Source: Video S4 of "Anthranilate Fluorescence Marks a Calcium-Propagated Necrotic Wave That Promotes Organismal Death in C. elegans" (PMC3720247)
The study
The authors follow the natural blue fluorescence of the nematode C. elegans in individual worms during life and around death, and compare wild type with mutants. In healthy worms this fluorescence sits in gut granules, lysosome-related organelles of the intestinal cells.

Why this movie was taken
It shows a young adult inx-16 mutant on an agar plate, killed by placing a hot platinum wire (worm pick) immediately beside it. INX-16 is an innexin (gap junction protein) already known to be needed for calcium transmission between intestinal cells during defecation. Blue is the worm's own fluorescence, probably seen through the DAPI filter set described in the methods; no dye or reporter is mentioned. Single panel, no printed clock or scale bar. Filming lasted about 6 min (242 frames, so roughly 1.5 s each if evenly spaced). The end heated is not stated. The genotype comes from the caption and file order only; Video S3 is a similar hot-wire movie without a stated mutation, so a swap cannot be excluded.

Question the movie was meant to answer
In a worm lacking normal INX-16, how does blue fluorescence behave in place and brightness after a lethal heat injury?

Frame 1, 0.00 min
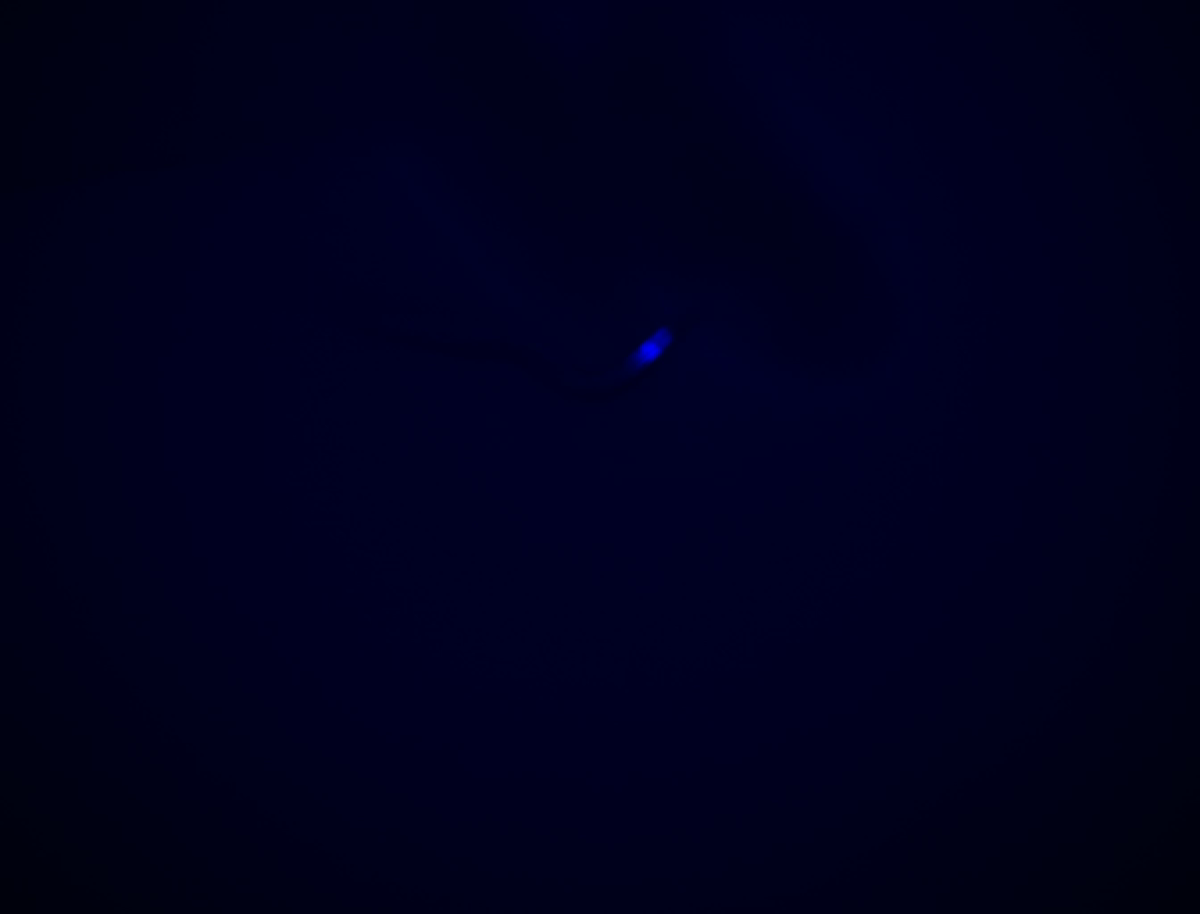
The intestine of C. elegans is a tube of 20 large epithelial cells, a front ring of four and eight pairs behind it (PMC13675006), which digest food, store nutrients and carry acidic, lysosome-related gut granules. The granules hold a naturally blue-fluorescent anthranilate (PMC3735983), so the signal reports on the granules without any dye. Neighbouring cells are coupled by innexin gap junctions. In defecation, a calcium rise normally starts in the posterior gut and passes forward from cell to cell, and INX-16 is needed for that transmission. Lethal heat probably damages cells and floods them with calcium, which in other necrotic cells activates proteases and breaks lysosomes. Granule breakdown could then release fluorophore from an acidic, quenching interior and make it brighten. The experiment asks whether such damage stays local when coupling is impaired.

Here the gut signal is already strongly uneven: one short stretch, perhaps one or a few intestinal rings, glows intensely, with dimmer flanks, while the body beyond it is barely above background. A healthy gut would be expected to fluoresce more evenly, so these cells have probably already been injured. A broad, blurred dark shape, perhaps the out-of-focus wire or its shadow, already lies beyond the blunt end of this stretch. A single frame cannot prove the injury, nor does it identify head or tail.

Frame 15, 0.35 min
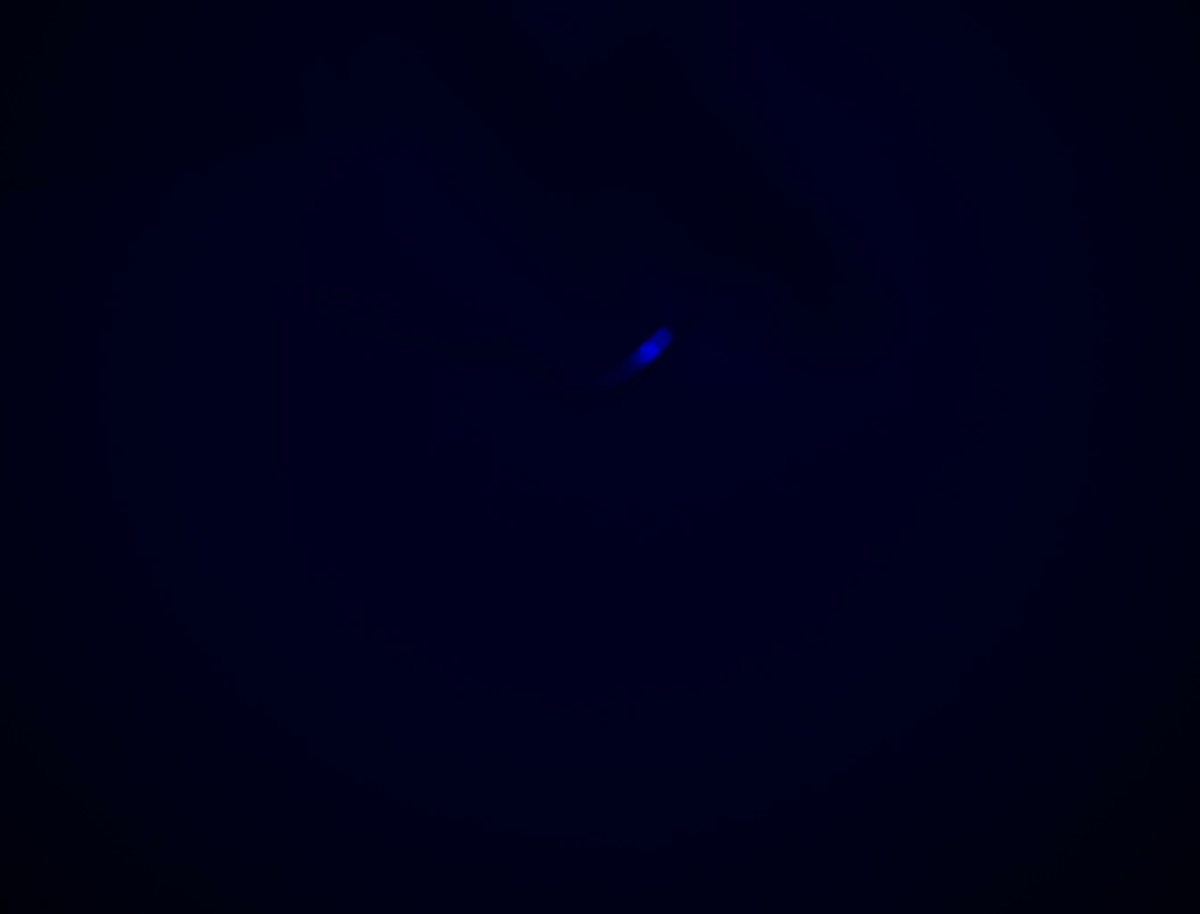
Fluorescence is now spreading along the gut in one direction, so cells that were dark about 20 s ago are probably entering the same breakdown as the injured segment. The faint flank has gradually lengthened by about one body width into previously dark body. It brightens while the surrounding agar dims, so stronger illumination does not explain it. The opposite end stays blunt and fixed, perhaps where the gut ends, though the anatomy cannot be identified.

The brightest cells have faded by roughly a tenth. Fluorophore leaking away or photobleaching could cause this, but so could falling illumination.

This weakens the idea that damage stays strictly local in the mutant. A calcium signal through remaining innexins could carry it forward, but calcium is not imaged here. Released fluorophore diffusing along the body, or slower granule failure in cells that received less heat, could also produce this graded, dim front.

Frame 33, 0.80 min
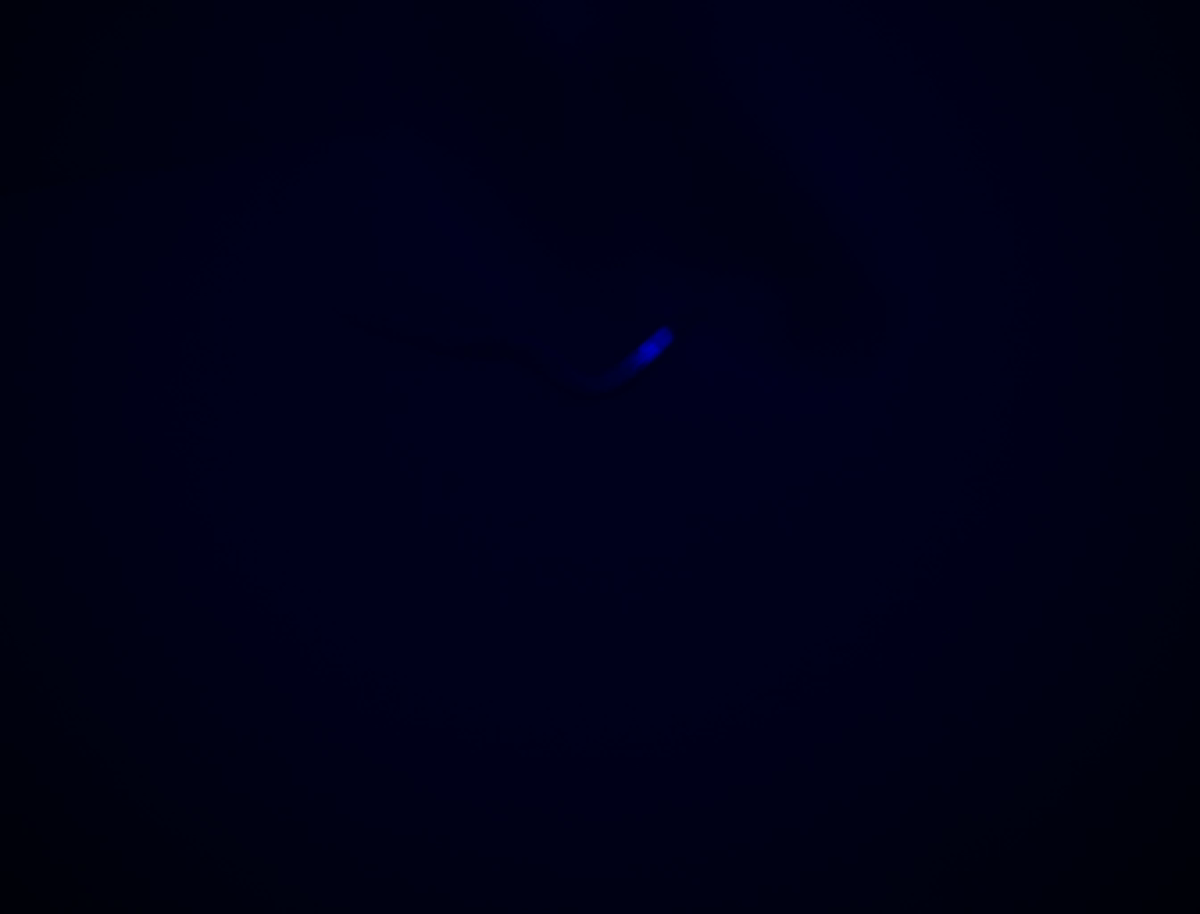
Glow keeps creeping into gut next to the injured segment, but weakly, so granule failure there is probably partial or only beginning. Over about 27 s the faint front has moved roughly one more body width and rounded the bend, with no sudden lighting of a whole cell ring, though the dimming agar also makes its tip easier to see.

Meanwhile the brightest cells have faded steadily, by about a sixth, while the blunt-end flank has held its level. Falling illumination alone should dim both, so fluorophore is probably leaving the core, or bleaching there while the flank gains a little.

The defecation calcium wave normally crosses the gut within seconds (PMC9374441), so this front is far slower. That does not exclude calcium as the trigger, since granule breakdown could lag behind it. Small molecules could also diffuse about this far in this time, so leakage from the first cells remains a strong alternative to new breakdown.

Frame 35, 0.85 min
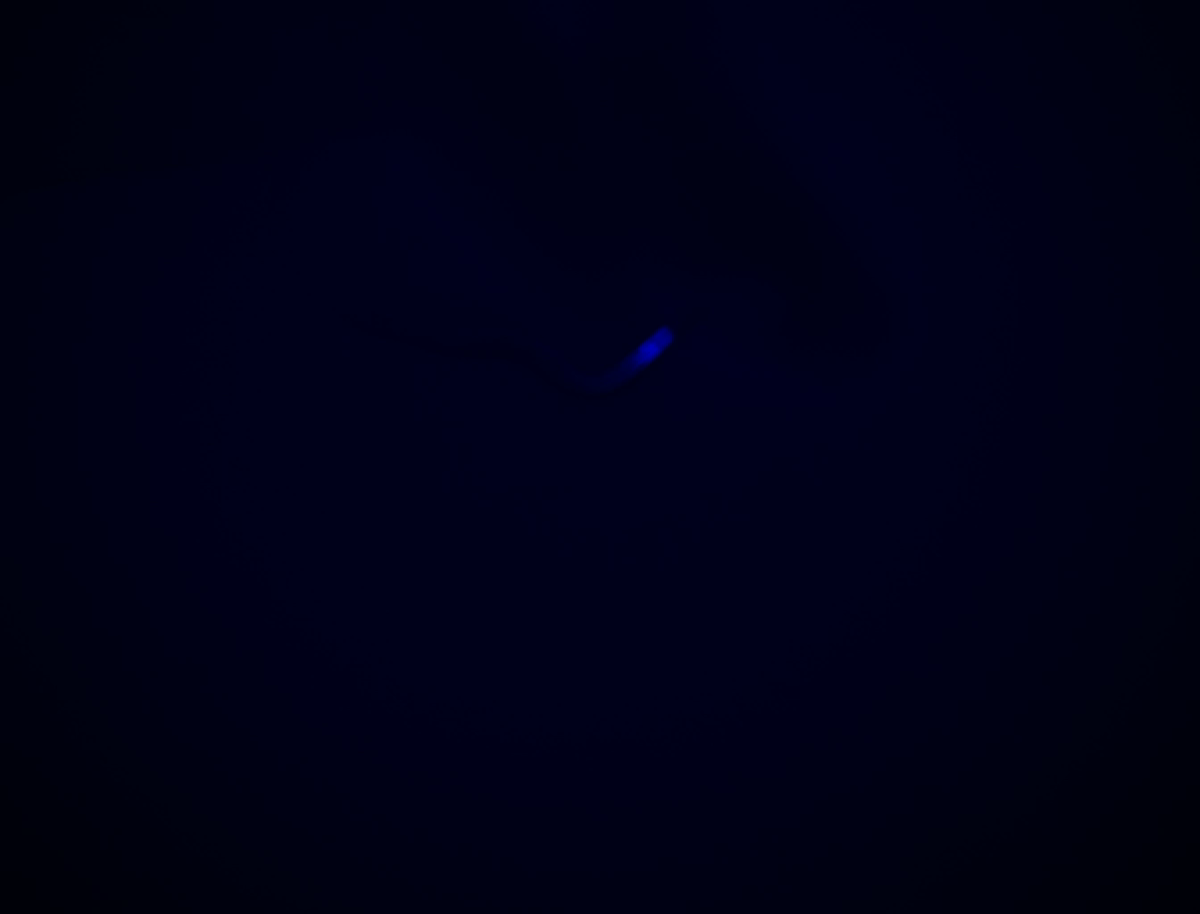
The gut did not visibly change over these 3 s. The injured segment keeps its bright core, its dimmer blunt flank and its faint tail around the bend, and none of the still-dark cells lights up. The agar glow rises and falls slightly within this interval, so differences that small along the faint tail cannot be read as granule failure or fluorophore loss.

This steadiness fits a slow process, either gradual granule breakdown or diffusion of released fluorophore. At the earlier pace of about one body width in 27 s, the front would advance only about a tenth of a body width here, too little to detect in so dim a signal. The pause therefore does not show that spread has stopped at a cell boundary, or that loss of INX-16 blocks it. The body also holds its posture, as expected if the heat has killed or paralysed its muscle, though a living worm can rest this long.

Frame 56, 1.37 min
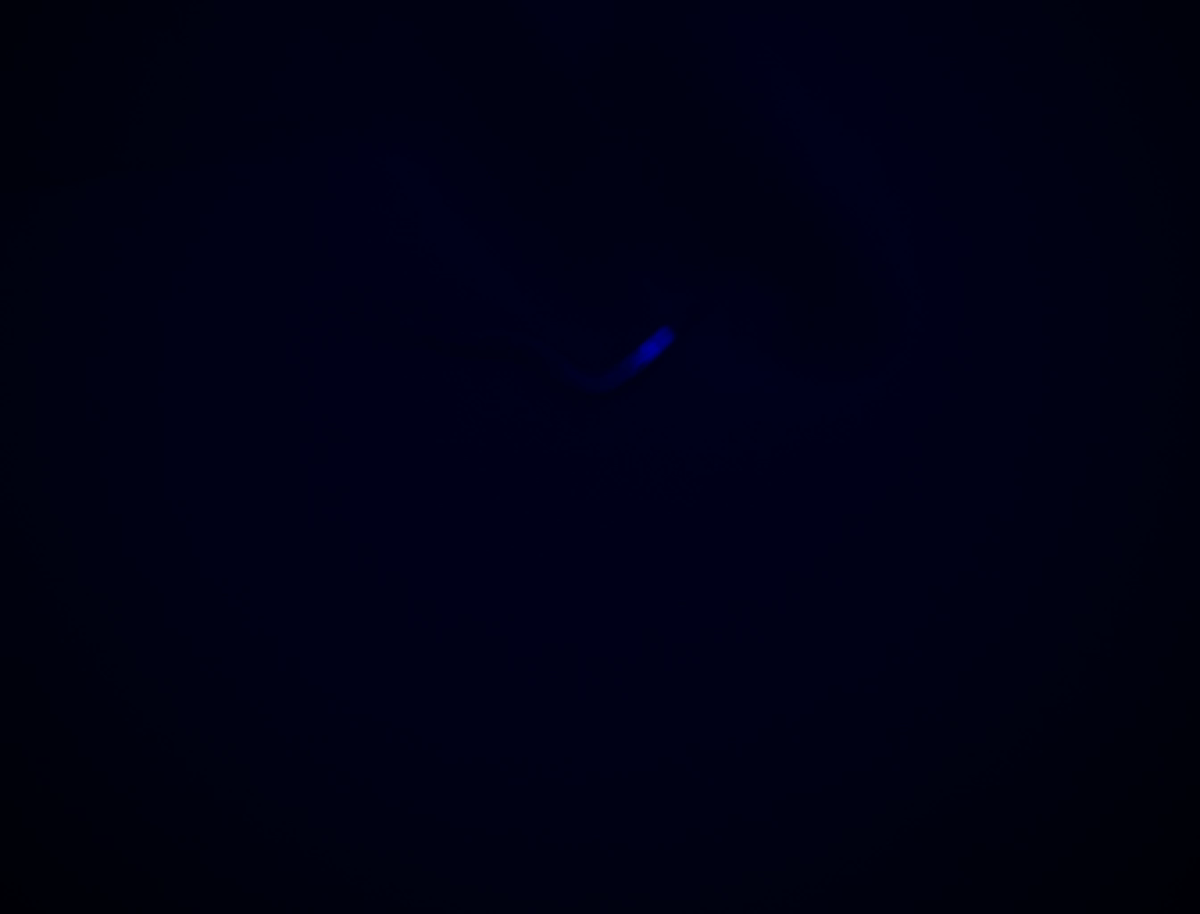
The gut signal is evening out along its length: the first-injured cells keep losing fluorescence while cells around the bend gain it. Over these 31 s the core fades by about a seventh towards the level of its blunt flank, which dims little. The tail becomes more distinct because it fills in behind its tip: its far part roughly doubles and the part next to the core gains about a fifth, even though the agar is dimmer. The tip itself advances by only about a third of a body width, so the front has slowed sharply.

Loss at the source with a gain next door is what leakage and diffusion of released fluorophore would give. Bleaching of the core plus partial granule failure in its neighbours would look similar. No distant stretch of gut lights up, so there is still no sign of a strong wave of granule breakdown, as might be expected if losing INX-16 weakens its relay. Without a wild-type comparison, this remains a guess. The unchanged posture makes death or paralysis more likely.

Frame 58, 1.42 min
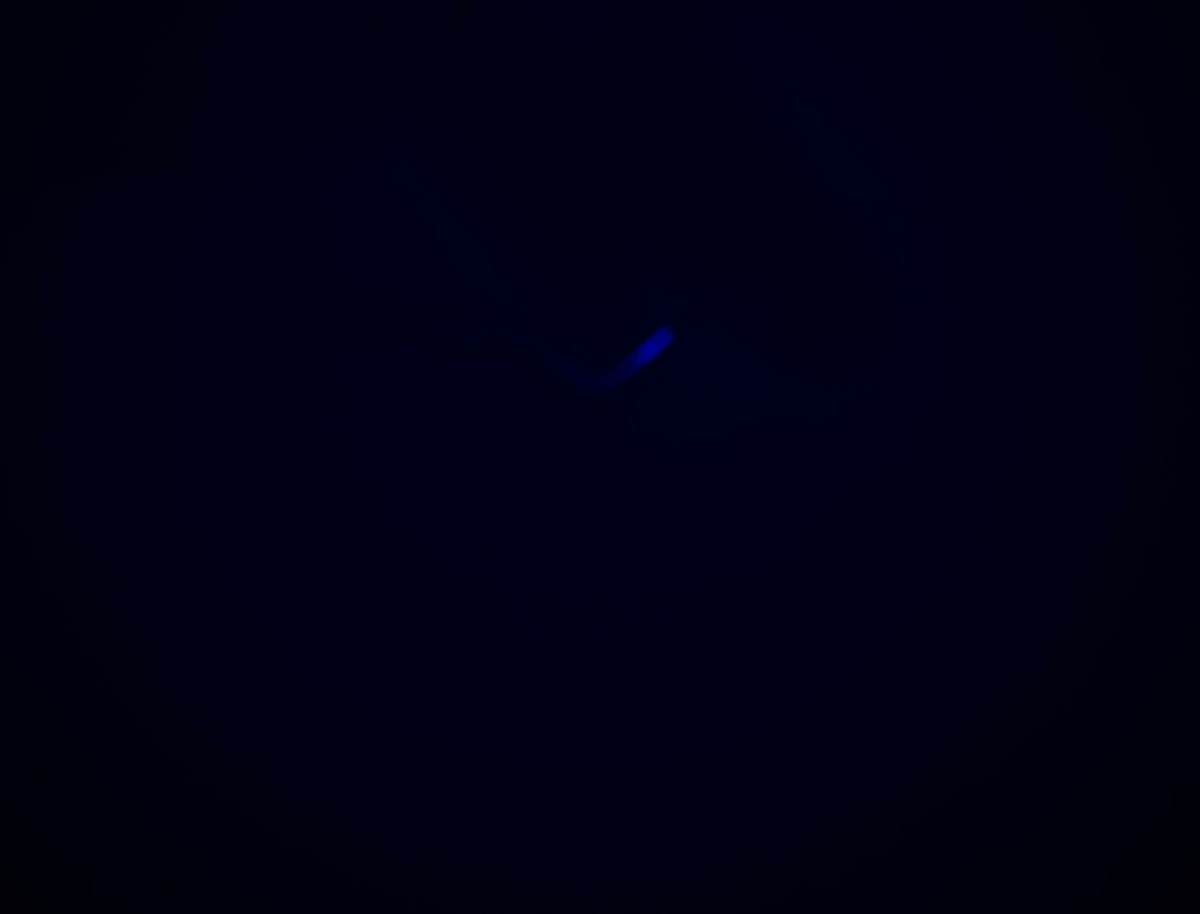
The gut shows no visible change over these 3 s: the injured cells, the blunt-end flank and the faint tail around the bend keep their places and relative brightness. The agar glow briefly rises and falls again, so small apparent changes in the tail are flicker rather than granule failure.

One lasting feature is informative. The signal still drops steeply where the bright core meets the tail, well over a minute into filming. A small fluorophore moving freely along the gut should have smoothed that step by now, so the earlier notes probably gave unrestricted diffusion too much weight. Much of the fluorophore may still be held in granules or bound to cell debris, or cell borders may slow its passage. Slow, partial granule failure in the neighbouring cells, or a restricted leak, fits better. Neither shows that losing INX-16 is the cause, since other innexins may remain and no wild-type worm is shown here.

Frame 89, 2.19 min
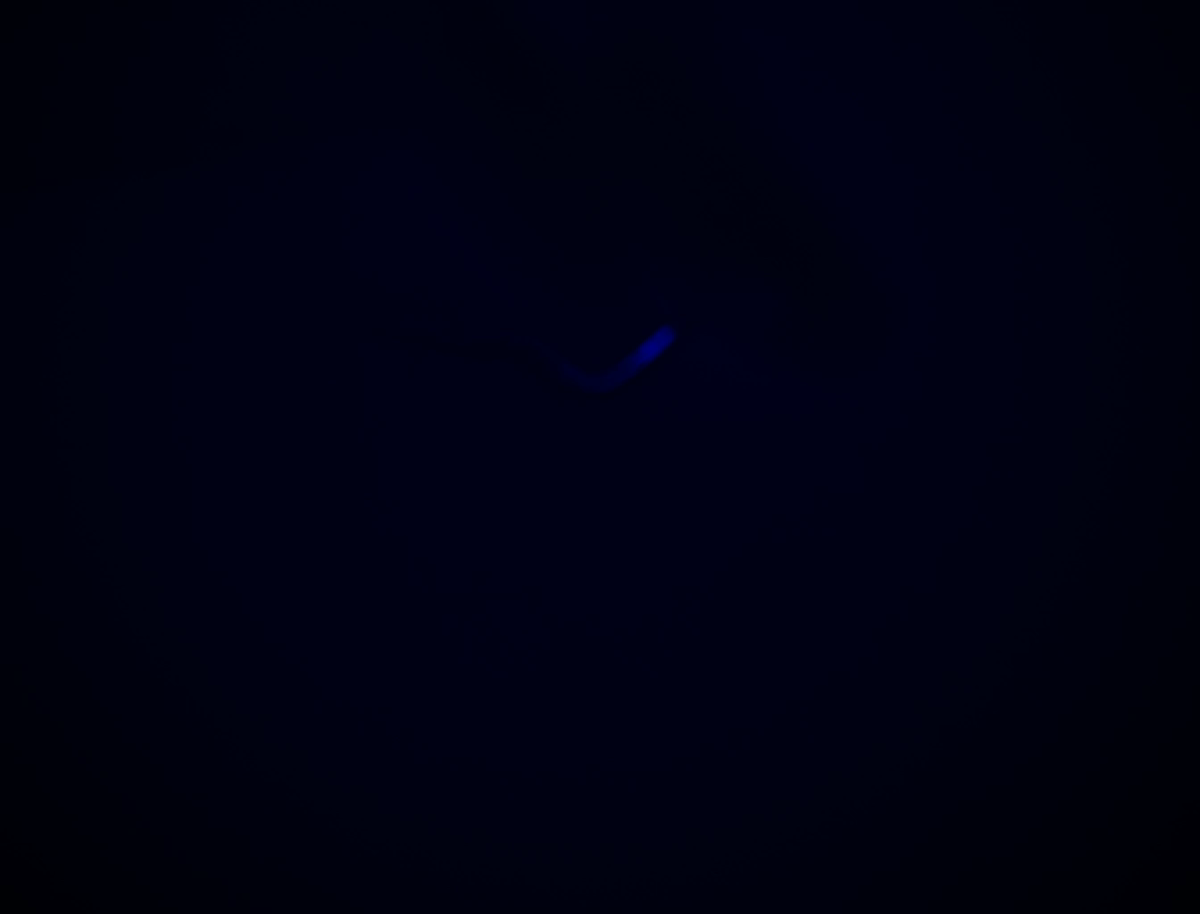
The first-injured gut cells keep losing fluorescence, while the tail gains it in place, most of all in the part beyond the bend, without clearly reaching new gut. Over these 46 s the core fades by about a fifth, and the blunt-end flank now dims too, so the difference between them shrinks. The agar also darkens a little, but the tail brightens, so falling illumination cannot explain the whole pattern. Fluorophore is probably leaking from ruptured cells, bleaching, or both.

The far part of the tail has gained about 60%, against only about a tenth next to the core, and now looks about as bright as the bend itself. Fluorophore diffusing from the core should weaken with distance, so this flatter profile, with the steep step at the core's edge still present, favours slow granule failure within those cells. Such dim signal makes that tentative.

The front has therefore slowed or stalled since the first minute. A weakened relay in the mutant could do this, but so could milder heating farther from the wire.

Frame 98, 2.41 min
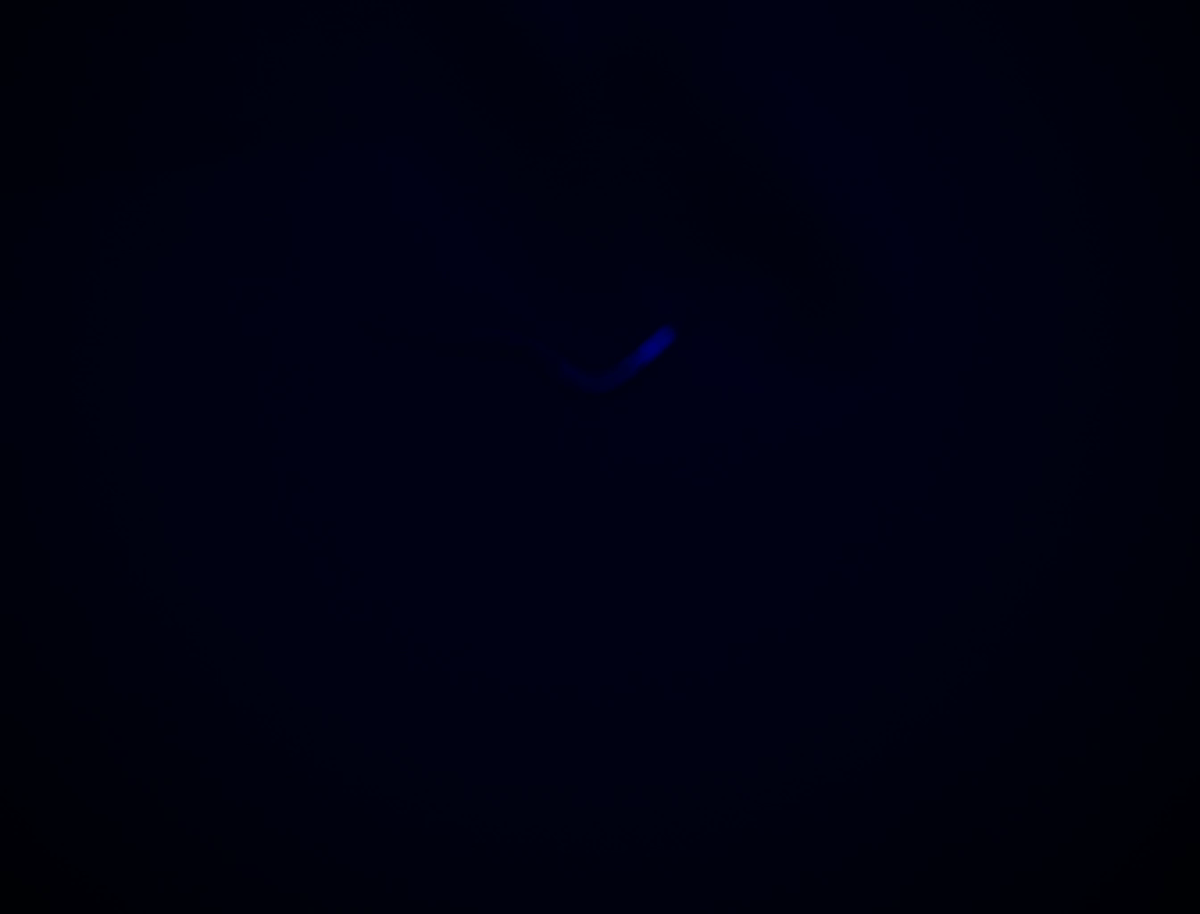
The injured gut is changing little now, which supports the stall suggested in the last note. Over these 13 s the bright core and its blunt flank fade slightly further and look almost level with each other, continuing the slow convergence already seen. The tail keeps its brightness and its course around the bend, and its far tip stays in place.

No new cells light up, and the drop from core to tail persists, perhaps a little softer. Some released fluorophore may be seeping across that edge, but most is probably still confined by membranes or bound to debris. The tail cells may have reached the limit of their granule breakdown, either because they received less heat or because little death signal reached them through impaired coupling, though 13 s is short for so slow a process. This interval cannot separate those explanations. The posture remains fixed.

